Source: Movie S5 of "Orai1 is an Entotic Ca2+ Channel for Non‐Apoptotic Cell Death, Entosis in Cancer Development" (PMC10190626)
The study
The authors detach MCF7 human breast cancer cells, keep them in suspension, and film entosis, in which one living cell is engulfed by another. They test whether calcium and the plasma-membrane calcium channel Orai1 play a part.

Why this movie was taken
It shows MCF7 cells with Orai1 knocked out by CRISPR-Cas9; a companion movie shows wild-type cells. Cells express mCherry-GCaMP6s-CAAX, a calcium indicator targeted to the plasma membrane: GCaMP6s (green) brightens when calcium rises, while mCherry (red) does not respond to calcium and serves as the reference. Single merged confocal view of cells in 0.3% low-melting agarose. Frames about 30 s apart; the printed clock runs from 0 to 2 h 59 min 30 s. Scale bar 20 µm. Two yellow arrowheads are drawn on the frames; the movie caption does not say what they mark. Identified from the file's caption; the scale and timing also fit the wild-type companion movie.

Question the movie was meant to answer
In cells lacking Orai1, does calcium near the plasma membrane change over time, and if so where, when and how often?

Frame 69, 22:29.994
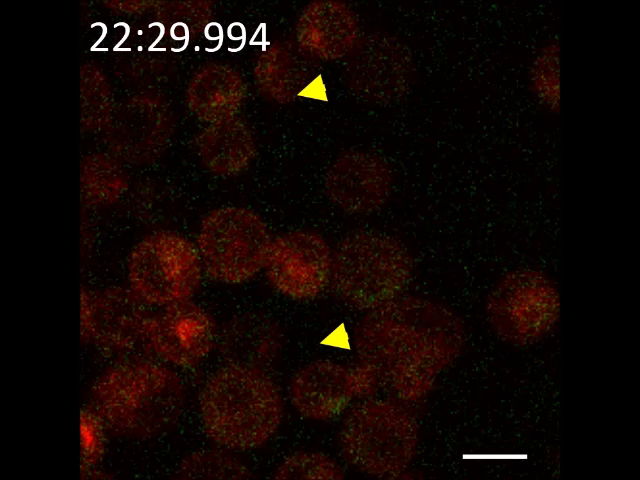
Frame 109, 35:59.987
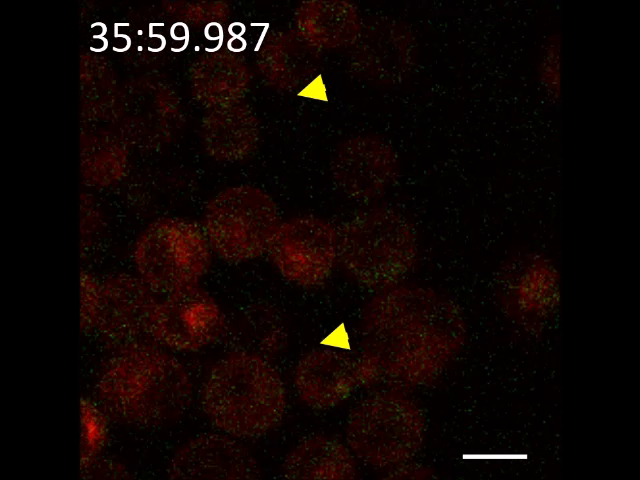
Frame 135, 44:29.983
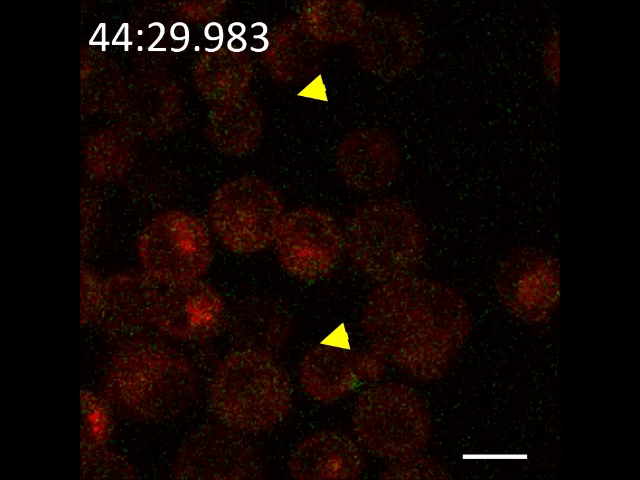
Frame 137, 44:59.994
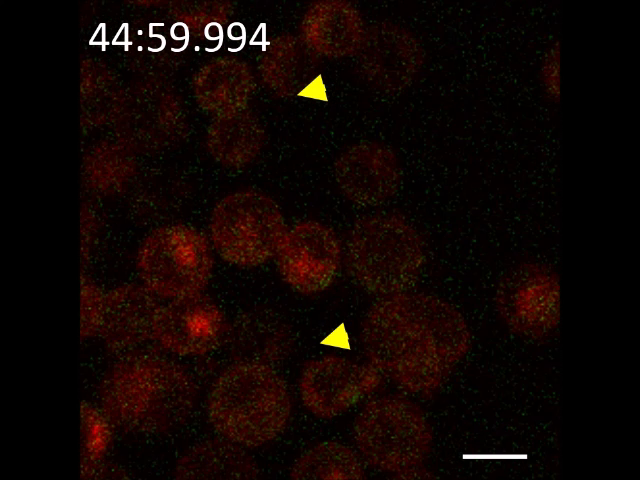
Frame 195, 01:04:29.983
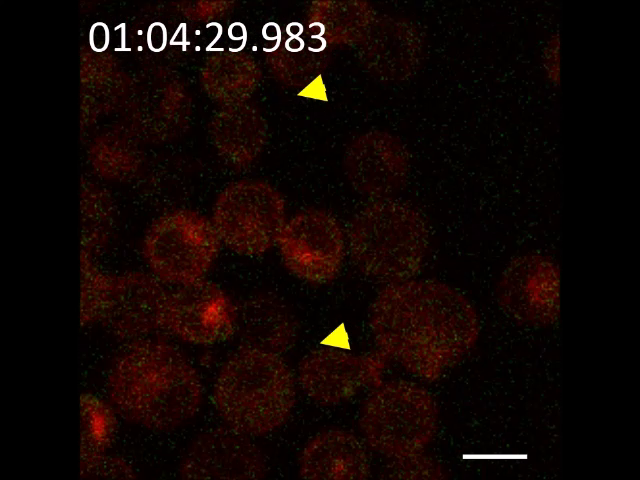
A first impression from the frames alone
The cell that signalled repeatedly goes quiet in calcium before it apparently enters its neighbour. Seen: brief whole-cell GCaMP6s rises occur at 8:00, 44:00, 46:30 and 1:06:00, with weaker ones up to 1:59:00. From about 2:18 the cell tapers into the cell below and no later whole-cell rise is detected. Established: actomyosin contraction drives entosis, and calcium can activate myosin through calmodulin and MLCK. Inference: if calcium helps here, it may prime the cell beforehand and not accompany each step of invasion, or RhoA-ROCK may suffice once invasion starts. It is one cell with long natural gaps between rises (about 53 min once), so the silence could be chance.

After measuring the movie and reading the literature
Calcium flashes stop before a cell is engulfed
In one cell lacking the Orai1 channel, calcium flashed five times and then stayed silent while the cell entered its neighbour; chance could explain this one silence, and the paper already reports that calcium flashes occur early in engulfment and are gone by its end.

What cannot be tested comes first: whether silence belongs to entry needs many invading knockout cells aligned to entry, and this movie offers one.

That cell is dim and rests on a larger one below it. Tracked through 360 time points after dropping repeats, it flashes green as a whole at 8:00, 44:00, 46:30, 1:06:00 and 1:59:00, 7-12 times above noise, with two weak rises at 55:00 and 61:30. Each lasts one 30 s point, red does not follow, and they are plain by eye. The reader's list is right, except that 1:59:00 is strong.

Entry is real: the cell tapers at 140-145 min and by about 150 lies inside its neighbour, pressing the host's dark nuclear area into a crescent. No rise follows in 60.5 min. Artificial rises as large as the real strong ones were found in 95-100% of trials; weak ones were nearly always missed. So strong rises did stop; weak ones are unknown.

For this cell alone, chance remains open: P is 0.06-0.26 depending on the test, a 60 min silence somewhere is expected in 45-73% of random series, and it had been silent for 53 min before. Nine of ten other knockout cells never flash, so quiet is usual there.

The wild-type companion gives firmer support, for a host. The cell beside its lower arrowhead rises 38 times, the last strong one at 124.5 and the last at 139 min, then none while it wraps its neighbour. Its final silence, 40.5 min, exceeds its longest earlier gap, 15.5 min. Another cell in the field still rises at 154.5 min, so the stop is not field-wide. Its invading partner never rises, which lends the invader claim nothing.

The source paper already reports the pattern: rises mainly in early to mid engulfment, gone after completion, calcium less needed late (Figs 1I,J, 3F and S3). The knockout trace in Figure 3F shows one invader rise about 37 min before completion, then silence; here the last rise is 29-37 min before, so it may be this pair (inference).

What is left is small: this one cell also rose four times 80-140 min before completion, outside the paper's 60 min window, so some rises need no Orai1. The paper's discussion allows for other channels. Priming, and RhoA-ROCK taking over, are untested. The observation is sound; the finding is ordinary for this paper.

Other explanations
(1) Chance gap in a sparse series, about 35%. For: 53 min of silence before, and a 60-min silence expected in 45-73% of random series. Against: wild-type host and the paper's plots; not excluded for this cell. (2) Undersampling: rises last one 30 s point, and in the faster Movie 3 they are gone within about 25 s, so some are missed. It thins both periods alike and cannot alone make a stop; it weakens the silence. (3) Focus, dimming or mixing with the host after entry, under 5% for strong rises: recovered in 95-100% of injected trials; not excluded for weak rises. (4) General quiet of KO cells: 9 of 10 tracked KO cells, the host included, had no rise in 180 min; the tenth had only a raised start to 4.5 min. This partly meets the reader's refutation test. Their thresholds (6 sd of 0.7-1.3) could miss a rise as small as the dim cell's. They were never active, so they do not show an active cell stopping.

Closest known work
PMC10190626 (source, opened): same stop in WT and KO, with mechanism and late-stage calcium independence. Left over: rises of one KO invader 80-140 min before completion, which it does not plot. PMC11059358 (2024 entosis review, opened at calcium passages): cites the source for calcium, septins and MLCK; no timing data. PMC4091095 (opened at ROCK passages): ROCK-dependent entry with a rear actin cup in MCF10A; same process, no calcium timing found. PMC8534458 (not opened, abstract only): apoptotic cells trigger Orai1-STIM1 calcium entry in phagocytes; a different engulfment. Four searches found no other calcium time course in entosis.

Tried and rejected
Duplicate frames as cause of rises: rejected. Illumination jump: rejected, background and red do not follow. Automatic whole-field scans: swamped by arrowhead and timestamp pixels, replaced by tracked ROIs. Host rise at 44:30 (z 5.3): not found in a larger ROI, dropped. Upper-left KO cell (rises at 32.5, 35.5, 44.0 min): could not be followed afterwards, so no active non-engulfing KO control exists. A check failed through my own channel mix-up (red read as green) and was redone as a check. Uniform-rate P for the wild-type host (5e-05) is not relied on because its rises are clustered; gap lengths are used.

